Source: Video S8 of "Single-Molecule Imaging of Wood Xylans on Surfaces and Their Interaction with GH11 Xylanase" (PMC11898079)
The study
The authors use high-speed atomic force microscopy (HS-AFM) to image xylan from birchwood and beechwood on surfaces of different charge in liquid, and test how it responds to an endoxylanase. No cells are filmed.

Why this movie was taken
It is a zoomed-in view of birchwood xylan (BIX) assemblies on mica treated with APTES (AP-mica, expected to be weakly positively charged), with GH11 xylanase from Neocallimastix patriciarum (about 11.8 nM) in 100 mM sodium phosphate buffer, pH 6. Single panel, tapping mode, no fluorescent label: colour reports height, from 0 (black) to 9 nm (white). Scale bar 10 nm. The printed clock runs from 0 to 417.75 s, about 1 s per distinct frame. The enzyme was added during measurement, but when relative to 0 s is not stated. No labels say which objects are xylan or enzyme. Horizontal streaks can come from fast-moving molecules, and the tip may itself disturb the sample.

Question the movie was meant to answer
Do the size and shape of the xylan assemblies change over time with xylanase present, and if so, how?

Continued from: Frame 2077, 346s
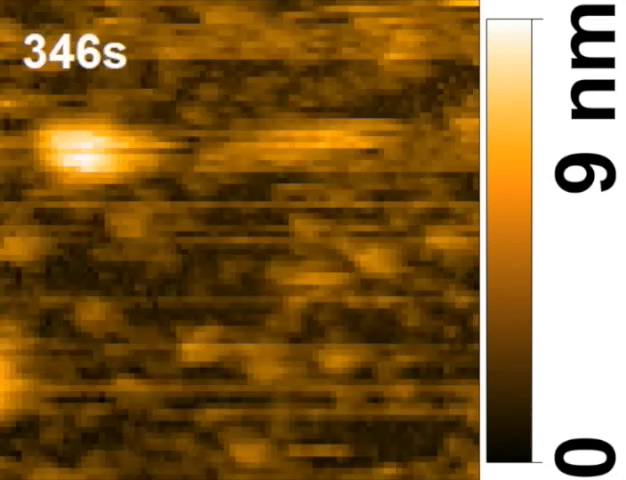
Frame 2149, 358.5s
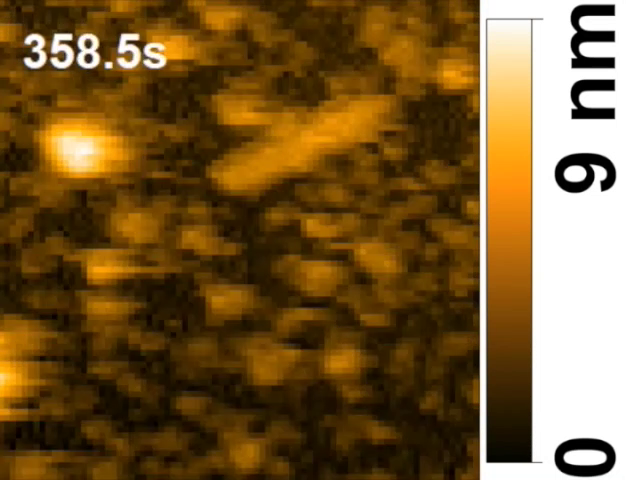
The rod swings back toward its knobbed flank as one intact xylan bundle, showing again that its orientation can reverse. After the height reference recovers, it keeps its shallow angle and flank knob until about 356 s, confirming that the ragged outline at 346 s was not cleavage. Over the next 2-3 s its outer end moves several nanometres toward that flank, while its inner end shifts slightly the other way. The core and edge assembly stay put, so the rod itself turned, probably about a contact nearer its inner end.

The knob is no longer distinct and may now lie under or against the rod, while a separate particle just beyond it stays in place. A particle near the outer end disappears from its old spot, and a similar one appears farther along the direction of swing. A tip push moving both is plausible, with fewer surface contacts after GH11 xylanase action perhaps making the rod easier to turn. It is about 38 nm long and just under half the core's height, much as before the swing, so no new cut is evident. It is not undigested, however: it was about 53 nm long at the start, and matched the core in height around 60 s.

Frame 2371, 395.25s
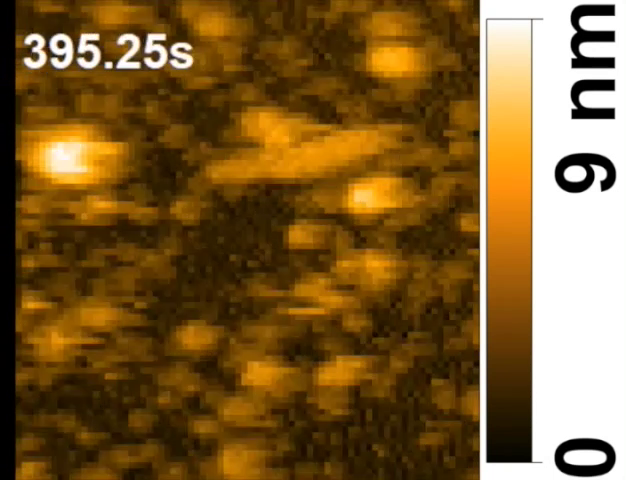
The rod rocks back and forth as one xylan bundle, while a neighbouring particle joins its flank. From its steep position at 358.5-360 s it flattens unevenly until about 377 s, tilts steeply again around 386-388 s, and is shallow once more by 395.25 s. Its length stays near 39 nm and the core does not turn with it. Such reversible swinging fits loose surface attachment, although tip pushing remains plausible.

The particle I called separate at 358.5 s is touching the rod by 364.5 s. It stays attached and by 395.25 s forms a short branch closer to the rod's middle, probably the returning knob. The flank therefore still recaptures material. The rod's height holds at just under half the core's, with no sign of recovery. A small, low piece lies just beyond its tapered inner end at 394.5 s; it could be a fragment coming off or one that has landed there.

A compact particle, taller than the rod, appears below its outer end by 382.75 s and stays. It is more likely a multichain fragment or aggregate than one flat xylan chain or a lone enzyme. The edge assembly is missing only while the field is cropped at about 380-383 s and is back by 386 s, so its present absence is probably cropping too, not digestion.

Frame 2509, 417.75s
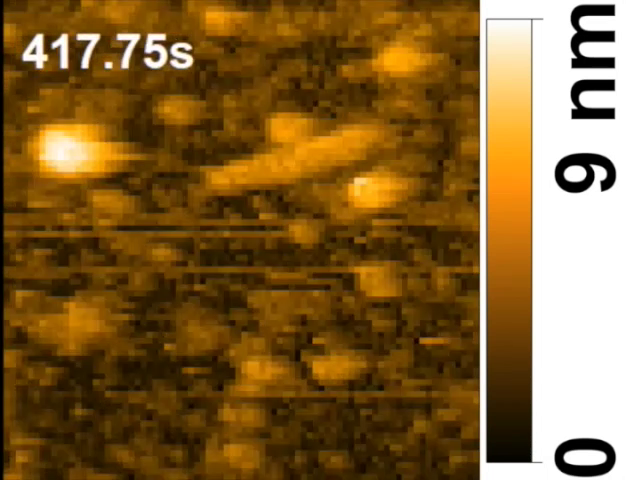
The xylan rod's side branch divides. Through 402.75 s it reaches outward from the flank; from 407 s its outer part is a separate low bump beside a compact knob that stays on the rod. By 414.5 s a bump lies farther off, toward the core, and remains at 417.75 s, so it is probably the same piece settled on the surface. GH11 xylanase may have cut chains linking the two, but this flank has repeatedly released and recaptured material, so simple unbinding or tip pushing would also fit. The rod again tilts slightly toward the knob, still one bundle of about 39 nm.

Two low particles below the core merge into one patch from 407 s, possibly fragments clustering. The edge assembly's return at 402.75 and 407 s supports cropping earlier; its final absence is less certain.

Overall, the mass lost its flanks between about 37 and 58 s, and about a third of its height in the last two seconds of that; its core then largely persisted. The rod did not: it lost roughly a quarter of its length and about half its height relative to the core. That fits fast attack on accessible chains and slower erosion of denser ones, but without an enzyme-free comparison here, tip erosion remains possible.

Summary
Birchwood xylan chains associate into multichain assemblies, probably held to the weakly positive surface partly by acidic side groups. GH11 xylanase cuts inside accessible chains and needs a run of unsubstituted xyloses (PMC6208967), so loose regions should yield before dense ones. A measurement jolt at 8–10 s, possibly enzyme injection, left the assemblies intact. From about 37 s the bulky mass lost its flanks, and between 55 and 58 s it collapsed to a compact core about a third lower, which then largely persisted. The rod swung abruptly at about 100 s, leaving a flank projection behind, lost an end hook by 132.5 s and rocked back and forth later. Its flank released and recaptured small pieces (about 249–260, 267 and 364–414 s), while fragments or enzyme moved nearby.

The rod eroded slowly as well. Its length falls from about 53 nm at the start to 46 nm by 45 s, 42–43 nm from 75 to 190 s, 40 nm near 290 s and 39 nm at the end: early loss is mostly at the outer end, later loss mostly at the inner end. The tallest point tops the scale in every scan, so heights are safest compared within a scan. The rod matches the core at about 60–75 s, is about two thirds as high from 102 to 200 s, and just under half from 270 s on.

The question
Yes for the change, no for its cause. The bulky mass shrinks from about 33 to 15 nm across and drops in height by about a third, mostly by 58 s; its core then changes little, with at most slight shrinkage after 380 s. The rod turns, becomes narrower, loses about half its height relative to both the core and the surface texture, and ends about a quarter shorter, without splitting in two. This fits xylanase eroding accessible xylan first and denser bundles more slowly. The movie does not establish the cause: enzyme timing is unknown, the enzyme is not identified, no enzyme-free control is shown here, and tip scraping or fragment desorption could contribute. Scanning tips can dislodge even streptavidin bound to biotin (PMC7496922).

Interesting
1. The mass collapses within about two seconds, but its core resists for 350 s while the rod beside it keeps thinning. Dense packing or side groups may block GH11 xylanase in the core. The change is clear, the cause uncertain. Compare inactive enzyme, and add α-glucuronidase with fresh xylanase to see whether the core becomes digestible.

2. The rod pivots reversibly while remaining one bundle (swings near 100, 200, 288, 293–296, 357 and 386 s). It may be held by few contacts, perhaps reduced by cutting. I am confident it turns, since the core does not turn with it, but unsure what drives it. Vary tip force and scan direction, with and without enzyme, and change surface charge or salt.

3. One rod flank repeatedly gains and loses a knob (250–253, 258, 267, 364 and 407 s). Exposed chains there could recapture fragments, or the site could bind enzyme. Recurrence is fairly certain, identity is not. Image fluorescently labelled active and inactive xylanase alongside AFM, and test whether added xylan fragments dock there.

